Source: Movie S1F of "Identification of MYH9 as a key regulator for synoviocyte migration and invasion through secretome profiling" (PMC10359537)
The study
The authors profile proteins secreted by fibroblast-like synoviocytes from patients with rheumatoid arthritis (RA-FLSs), then test what one of them, MYH9 (the heavy chain of non-muscle myosin IIA), does in these cells, using siRNA and blebbistatin, an inhibitor of non-muscle myosin II.

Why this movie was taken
It is one of three live wound assays comparing vehicle, 0.5 µM and 1 µM blebbistatin; this one should be 0.5 µM. Cultured human RA-FLSs were wounded with a pipette tip, leaving a cell-free strip, and filmed for about 16 h. Single panel, phase contrast (labelled in the frame), no fluorescent marker. The clock at top right (h:min:s) runs from 0:10:55 to 16:31:03, about 10 min per frame. No scale bar is visible; the scale is not given.

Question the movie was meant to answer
How do the cells at and behind the wound edges behave over about 16 h in this dose of blebbistatin, and how much of the cell-free strip do they cover, for comparison with the other conditions?

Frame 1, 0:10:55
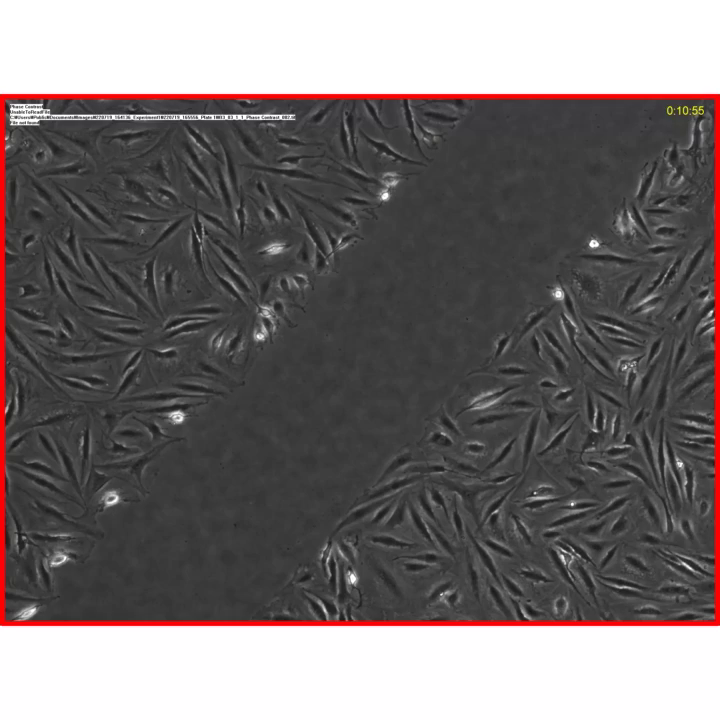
These are fibroblast-like synoviocytes from rheumatoid joints, mesenchymal cells that in disease invade cartilage and bone. Cells of this type usually migrate as loosely connected individuals rather than as a sealed sheet. Rac- and Arp2/3-driven actin polymerization pushes the front forward and integrin adhesions grip the substrate. Non-muscle myosin II, including the MYH9-encoded IIA form, pulls on actin to strengthen adhesions, hold the spindle shape and retract the rear. The scratch removes neighbours on one side, giving edge cells free space to enter. Blebbistatin blocks the myosin II motor across its isoforms, so the assay asks how migration proceeds when contractility is reduced, probably only partly at 0.5 µM.

At 11 minutes the strip is essentially empty and its margins are ragged, with few protrusions reaching into it. Behind both edges the layer is dense, and most cells are slender spindles aligned in small local groups, with no shared orientation toward the gap. Scattered rounded, phase-bright cells along the margins were probably damaged or partly detached by the tip; some may respread. Long branched tails, which might suggest failed rear retraction, are not widespread, so this frame serves as a baseline and does not yet reveal a drug effect.

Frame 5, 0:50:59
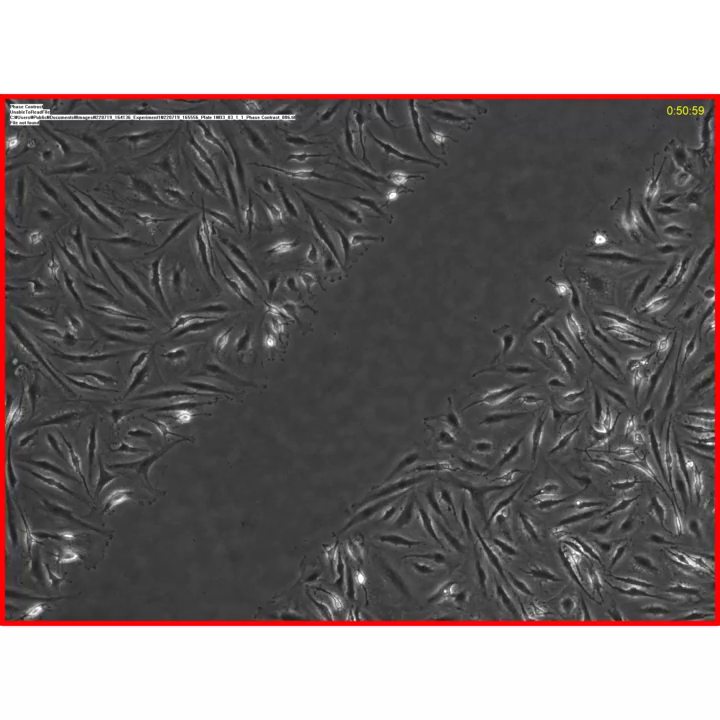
The edge fibroblasts have begun to enter the free space, mainly by extending fronts while most cell bodies stay near the margin. Allowing for a small field drift, short, thin processes with dark, ruffled tips now fringe both edges, probably small Arp2/3-driven lamellipodia at the ends of narrow extensions. The strip has barely narrowed, so actin protrusion has started ahead of net translocation. Two rounded cells on one margin have flattened and lengthened, supporting the earlier guess that some would respread; several others remain round.

Behind the edges, most clearly in the layer where rounded cells have not respread, many spindles gradually become phase-bright and thicker, with narrow, sometimes branched processes. The same change starts at the same clock time in the movies listed as vehicle and 1 µM, so blebbistatin is not needed for it. A response to something the wells share, such as wounding, fresh medium or handling, is a likelier cause, with ordinary overlap of cells perhaps adding to it.

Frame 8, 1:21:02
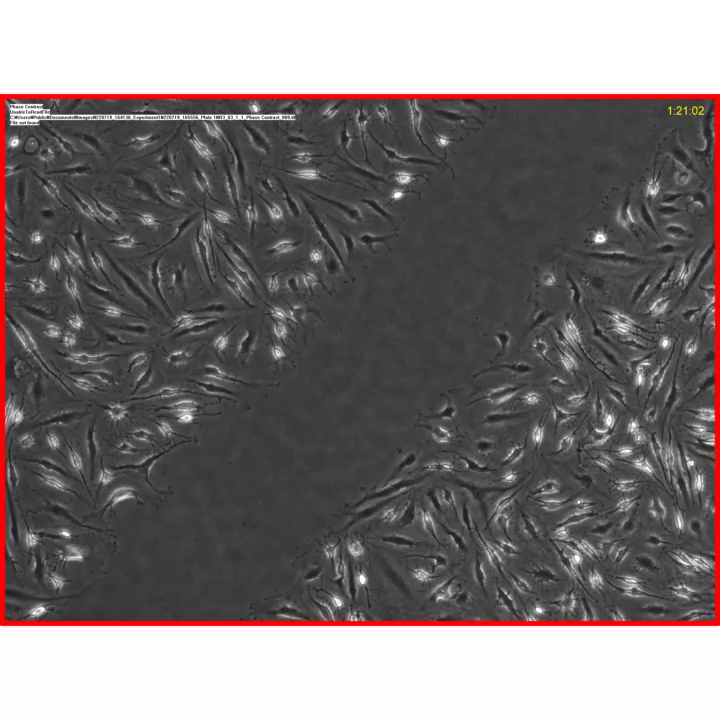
The fibroblasts behind both wound edges are losing their smooth spindle form. Over these 30 minutes more cell bodies draw in and thicken, becoming phase-bright, while thin, often branched processes stay extended around them. The change builds steadily and is now also common in the layer where it was sparse before. These shape changes make a focus shift an inadequate explanation. It is patchy, as dark, flat spindles persist beside altered cells.

Vehicle-treated cells compact over the same half hour to a similar extent, so reduced myosin II tension is not required. A response common to the wells, perhaps to wounding, a medium change or handling, could either shorten the bodies by contraction or loosen the membrane between attachments, leaving microtubule-supported arms. Phase contrast cannot tell whether tension rises or falls.

Edge cells keep fine processes with dark, ruffled tips in the gap, suggesting that actin-driven protrusion persists. Their bodies advance little so far, and cells and processes cover only about a tenth of the strip.

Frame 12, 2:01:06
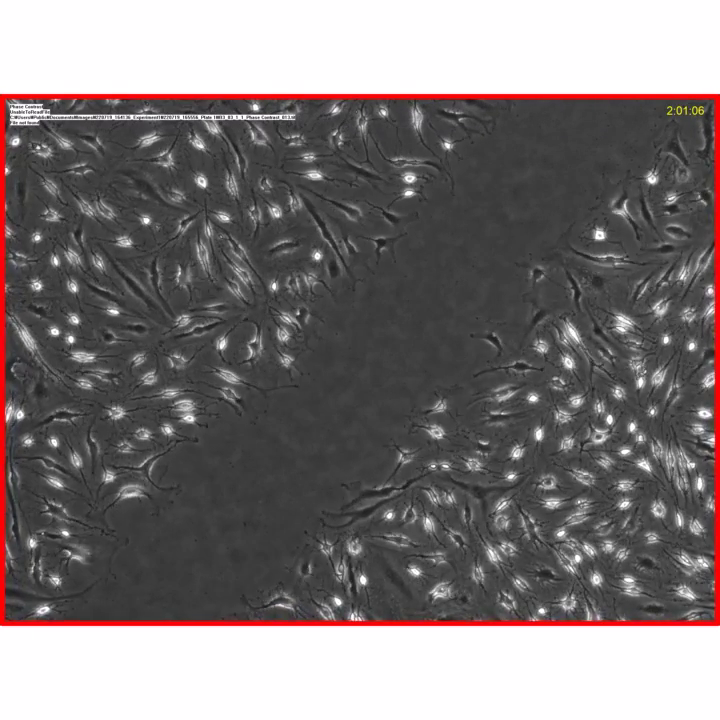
The fibroblasts behind both edges continue to draw in their bodies. Many are now small, thick, phase-bright centres with fine branched arms, especially in the layer that changed first, where dark, flat spindles persist only in patches. The bodies mostly stay in place, still held by their processes. No division or fragmentation is evident among these cells, so mass mitosis or apoptosis is unlikely.

The vehicle field compacts in step with this one, so stress fibre and adhesion loss under blebbistatin cannot be the main cause. The dose also argues against it: in REF52 fibroblasts some stress fibres survived even 50 to 75 µM blebbistatin (PMC3396643), far above 0.5 µM. Rho-driven contraction after a stress shared by the wells could shorten the bodies, but shape alone cannot show whether tension has fallen or risen.

At the margins, an aligned bundle and several single cells push fronts or thin processes farther into the gap, and one rounded edge cell appears to have respread. Other edge cells compact instead. Protrusion and spreading therefore continue while the layers behind compact, and about 17% of the strip is now covered.

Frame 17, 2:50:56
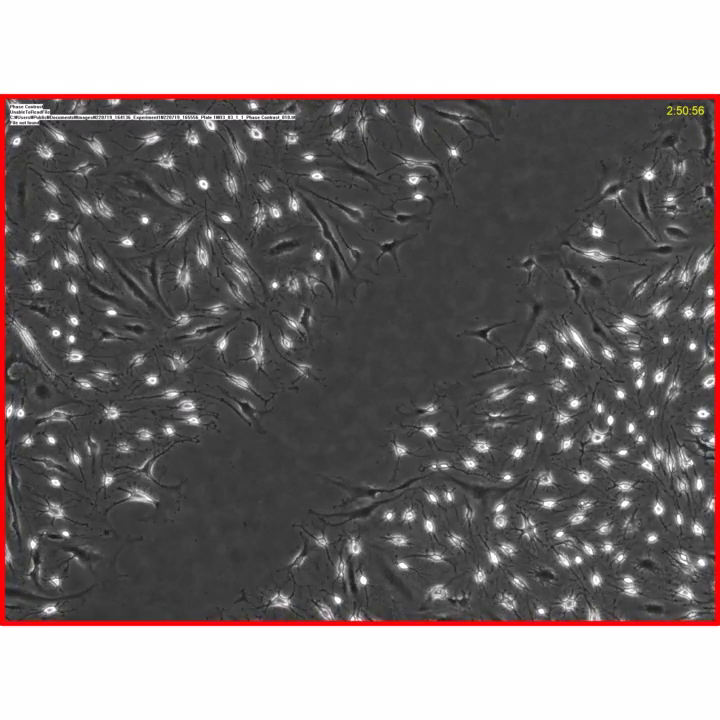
The synoviocytes keep compacting while still anchored, and the shape change now dominates the layer that changed first. Several remaining dark spindles there, and one at the margin, shorten into bright bodies with thin, often branched arms. The bodies hardly travel and neighbours do not visibly detach, so the distal adhesions of these arms probably still hold. The change remains gradual and patchy: the opposite layer keeps more flat spindles, though more of its cells have also compacted.

A few edge cells behave differently. One moves its body toward the gap while trailing a long, straight tail, another stretches a similar tail, and a third that had pioneered the gap becomes three-armed. Slow rear release under weakened myosin II could explain the tails, but two cells are weak evidence, and fibroblasts can form tails without drug. The aligned bundle and an opposite edge cell also advance slightly. Together these protrusions and small translocations raise coverage to about 26% of the strip, the same share as in the vehicle field. Entry has run at roughly 10% of the strip per hour since filming began, so compaction behind the edge does not hold the front back.

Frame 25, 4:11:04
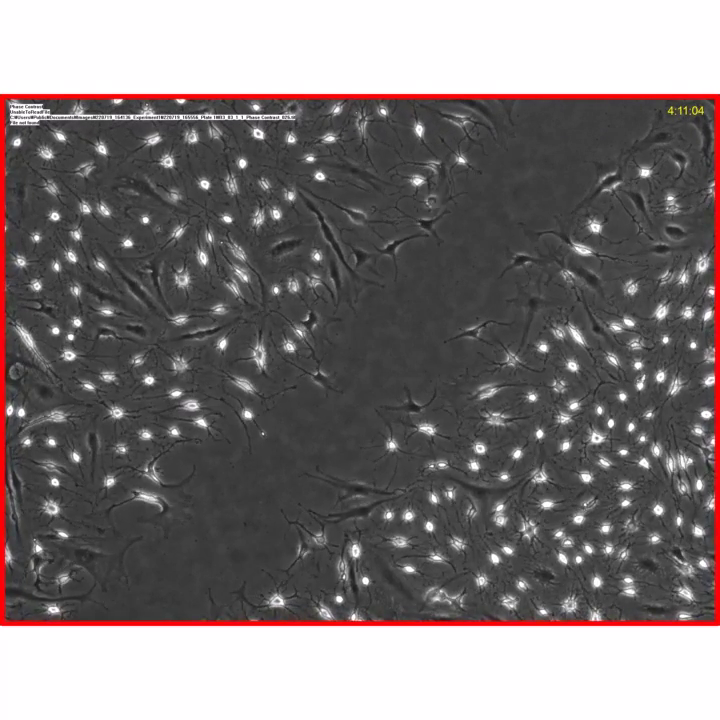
The synoviocyte layers now diverge from their edges. In the layer that compacted first, most cells keep the same small bodies and anchored arms, so shape change there has levelled off, while the opposite layer catches up as more elongated bodies shorten, reaching its peak at about 3:20. Most arms hold and bodies stay in place, so the cells remain attached in a low-spread state. That argues against progressive death, though not against stress. Vehicle-treated cells reach their most compact state at about the same time, so blebbistatin does not set this timing.

At the margins, actin-driven protrusion continues. Two neighbouring cells on the later-compacting side move into the gap, and an opposite, previously bright cell flattens and sends out curved arms. Another edge cell broadens with several fine processes. Yet one former spindle at the margin compacts to a bright body with a thin process, and the three-armed pioneer narrows without advancing. Competing, poorly aligned protrusions probably waste some of this activity, but coverage still grows from about 26% to 34%. Most of the strip remains open.

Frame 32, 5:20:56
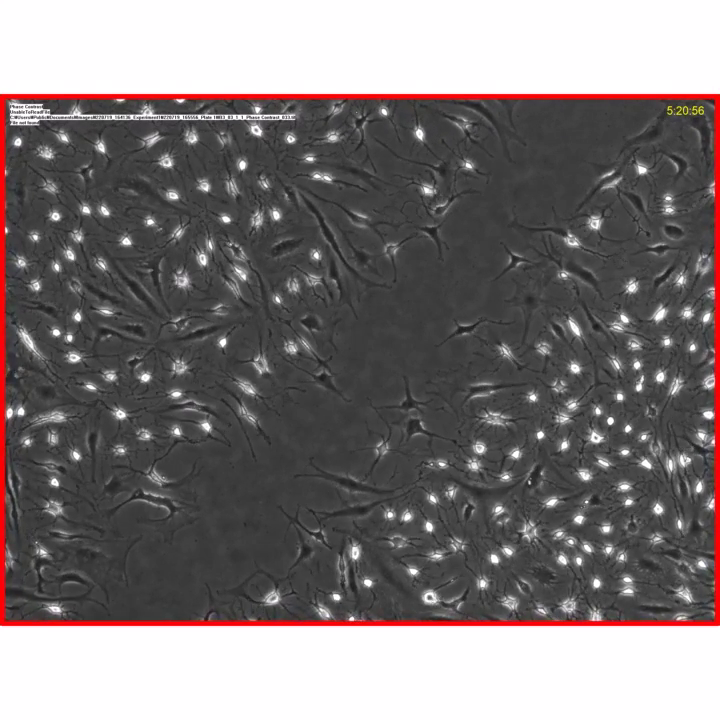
The compacted synoviocytes are beginning to respread, most clearly at the wound edges. On the margin of the layer that compacted first, one bright edge cell flattens into a dark, multi-armed body below its pioneering neighbour, and a second starts to thin. Across the gap, a compact cell lengthens into a spindle and the curved-armed cell broadens further. Deeper in the first-compacted layer, a few dark, flat cells also emerge among many that stay compact.

The low-spread state is therefore reversible for some cells, which further argues against progressive death. Fresh adhesion and actin-driven spreading probably underlie the recovery, aided at the edge by free substrate. Vehicle-treated cells respread over the same period, so recovery from a shared handling or medium stress is likelier than fading blebbistatin.

A first clear division appears in the later-compacting layer: a round, phase-bright cell becomes a touching pair at about 5:00, and the two daughters have begun to draw apart along one axis by 5:20. Furrowing normally needs myosin II, so enough motor activity remains. In the other layer one deep cell rounds up, possibly for mitosis. The three-armed pioneer and another edge cell advance modestly, with about 41% of the strip covered.

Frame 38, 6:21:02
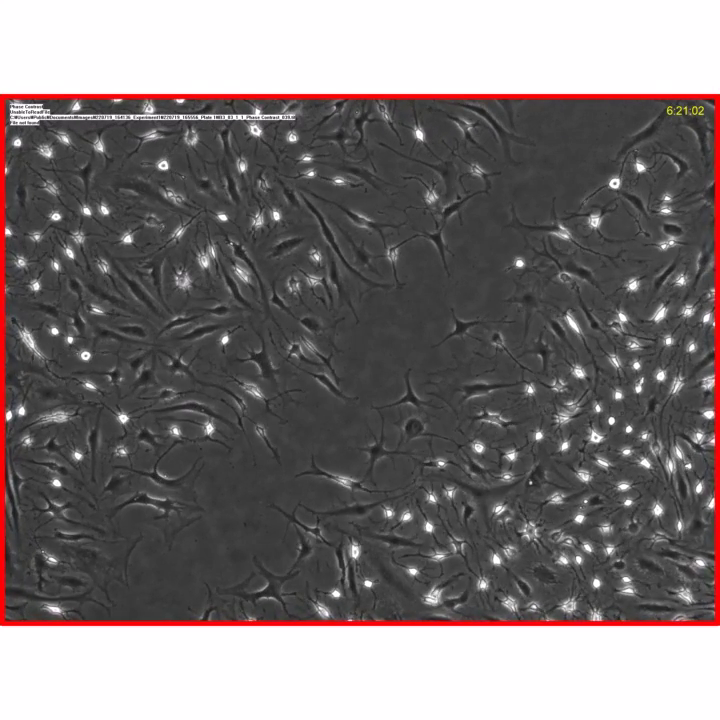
Respreading now overtakes compaction in the synoviocyte layer that compacted later, well behind its edge. One after another, its bright, star-shaped bodies flatten into dark, multi-armed cells, each within roughly 20 to 40 minutes, while neighbours stay compact. The arms that remained anchored probably act as a scaffold from which Rac-driven protrusion and new adhesions spread the cell again. Deep cells do this too, so free space helps but is not required. The other layer lags: its margin cells flatten, including one near the lower end of the strip, but most deeper cells remain compact. The vehicle layers recover at least as fast over this hour, so waning drug is not needed to explain it.

Not every cell spreads. Two edge cells on the lagging side, one of them previously dark and three-armed, and two deep cells in the recovering layer round up. Pre-mitotic rounding or renewed contraction is possible, as none of these four visibly divides. The deep cell that rounded in the lagging layer breaks into touching lobes at about 5:51 and then spreads, probably as daughters. The pioneers reshape their arms with little body movement, but spreading margin cells bring coverage to about 45%.

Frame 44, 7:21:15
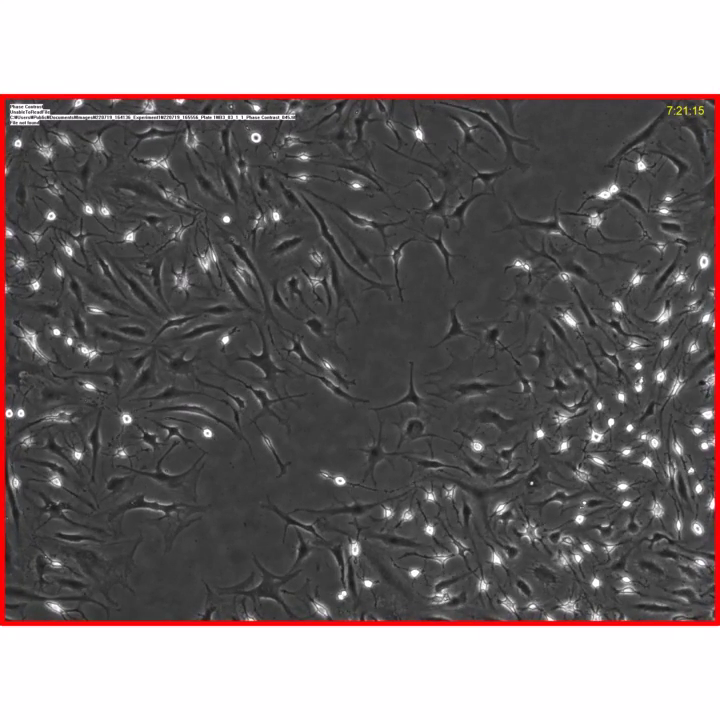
Several synoviocytes now divide, and all four cells that had rounded by 6:21 prove to have been pre-mitotic. On the lagging side, one rounded edge cell is a touching pair by 6:41 and the other by 7:01; in the recovering layer, the two deep rounded cells become pairs at about the same two times. Furrowing normally depends on a contractile ring driven by non-muscle myosin II, so these divisions probably mean enough motor activity remains, as expected at a dose this low. Final abscission cannot be judged, because failed daughters can still fuse later. Other cells newly round up in both layers, and one elongated edge cell draws in most of its arms. Whether these will divide is open.

Respreading continues, with more bright margin cells flattening into dark, multi-armed forms on both sides, while much of the deep lagging layer stays compact. The aligned bundle extends slightly farther into the gap, and the pioneers mainly reshape their arms. Arms and bodies now cover nearly half of the strip, close to the vehicle field, but the hourly gain has slowed to about a third of its early value.

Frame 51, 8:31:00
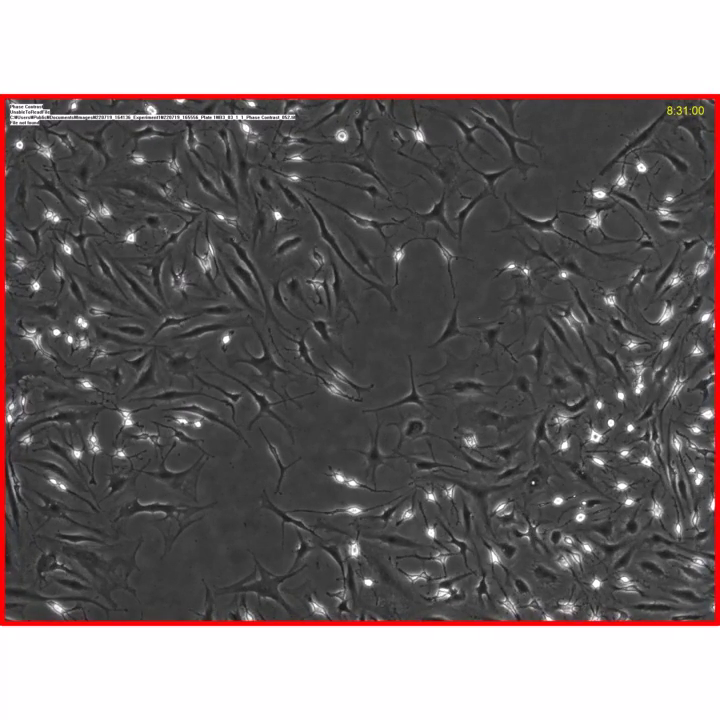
Division continues in the recovering synoviocyte layer, and some daughters quickly rejoin the spread population. Several rounded cells become pairs at different times. One does so within about 20 minutes, and by 8:31 its daughters have moved apart and are lengthening into spindles. In the gap, another rounded cell becomes a separated pair, and an earlier pair near the far margin has also drawn apart. This strengthens the case that enough myosin II activity remains for furrowing. Daughters pulling apart makes failed division less likely, but thin bridges could persist unseen.

Deep cells of the lagging layer now begin to flatten, with more dark spindles among bodies that stay compact, so recovery is spreading to the side that compacted first. It is not one-way: two neighbouring pioneers and another edge cell draw in their bodies and brighten while their long arms hold, either losing spread area or preparing to divide. Such retraction offsets part of the new protrusion, and division adds cells without directing them forward. Coverage still creeps up to about 52%, and arms from the two sides nearly meet across the middle, leaving the largest openings above and below.

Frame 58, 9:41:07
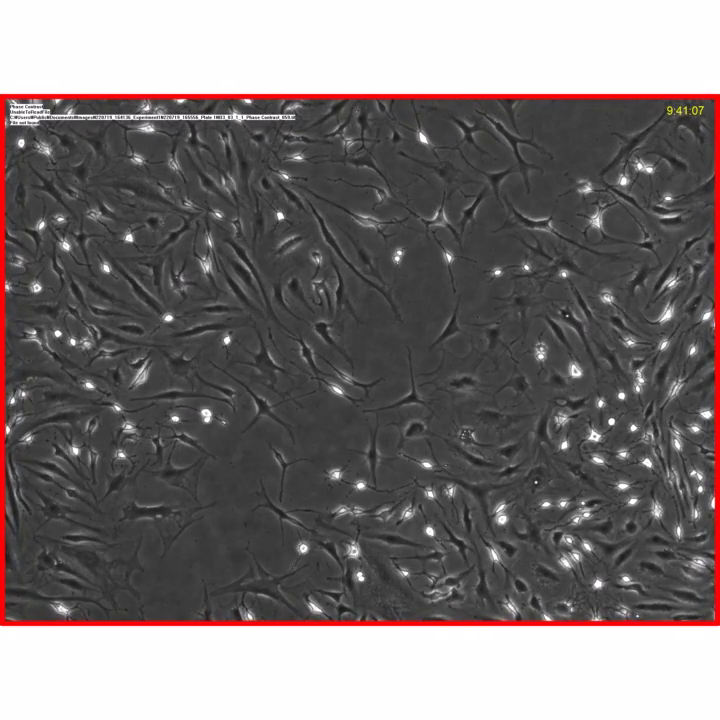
The recovering synoviocytes keep cycling between spreading, rounding and division, so individual shape changes do not simply track blebbistatin. In the gap, one of the two pioneers that had brightened withdraws its long arms and becomes a touching pair at 9:41, so its brightening was at least partly pre-mitotic. Its neighbour stays compact. A deep cell in the recovering layer also pinches into a two-lobed pair, while another compacts within about 20 minutes and a third begins to thicken without dividing. Further furrowing supports retained myosin II activity. One long-compact cell near the lagging margin takes another course: by about 9:20 it has flattened without dividing into a body packed with vesicles, probably a single damaged or vacuolated cell.

Existing pairs re-enter the adherent population: deep daughters flatten within about 20 minutes, and the separated gap daughters move farther apart. Respreading is slower in the lagging layer, where many deep cells remain compact and new pairs appear.

Edge cells mostly reshape in place, so rounding interrupts traction just where cells have open substrate. Coverage gains only about 3% over this interval, to about 55%, and the vehicle field gains a similar amount.

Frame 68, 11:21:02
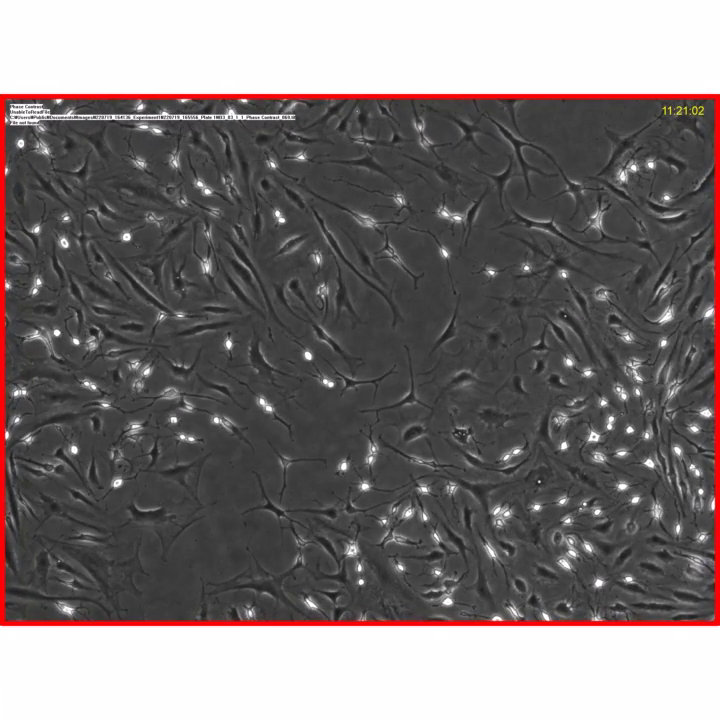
Division now runs as a wave through the margins, and it recruits the gap pioneers themselves. A dark spindle on the lagging edge thickens by 10:00, becomes a bright compact body by 10:30, and by 10:50 lies as two bodies still linked to long arms. Across the gap, a three-armed pioneer and the bright cell at the tip of the aligned bundle each become pairs. The compact neighbour noted at 9:41 does not: it is still a single bright body with a long arm, so compaction alone does not predict division.

Several daughters elongate along their mother's former axis within 20 to 40 minutes. Residual arms probably act like retraction fibres, keeping integrin anchorage through mitosis and guiding respreading. Furrowing remains frequent, consistent with retained myosin II activity, and vehicle-treated cells also round, split and respread over this interval; whether the rates differ is not known.

Many deep lagging cells stay compact. Daughters add bodies and processes inside the gap, but largely at the mother's position, so local crowding outpaces advance. Coverage rises only from about 55% to 57%, the slowest gain so far, and the lower strip keeps the widest opening.

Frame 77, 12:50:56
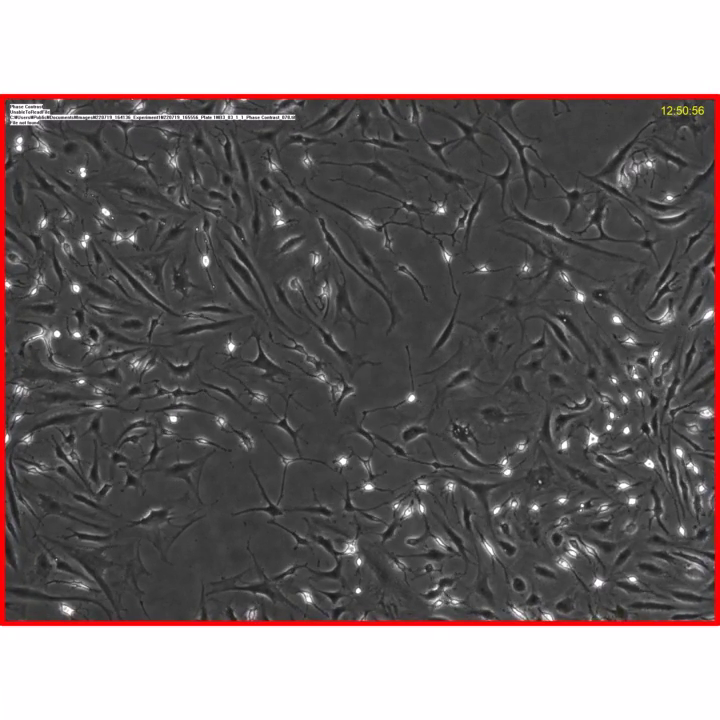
Respreading of daughters now outweighs new rounding at the wound margins, so the earlier wave of division is being converted into adherent area. Along the recovering edge, the bright pairs near the aligned bundle flatten one after another into dark, elongated cells with fine arms, some by about 12:11 and the last by about 12:50, and then occupy the adjoining gap. Mitotic exit normally restores integrin adhesion and Rac-driven spreading, which probably explains this recovery, with residual arms providing footholds.

Division has not ended: new pairs appear deep in the recovering layer. A dark, three-armed pioneer in the gap brightens by 12:11 and is compact by 12:21, keeping two long arms but losing its third. It is still one body at 12:50, so pre-mitotic rounding is likely but unproven.

The lagging layer also recovers, as several deep bodies flatten, some into curved, dark cells, though many remain compact and a few compact anew. Dark processes cross more of the narrower strip, but these arms cover little area, and the lower strip stays open.

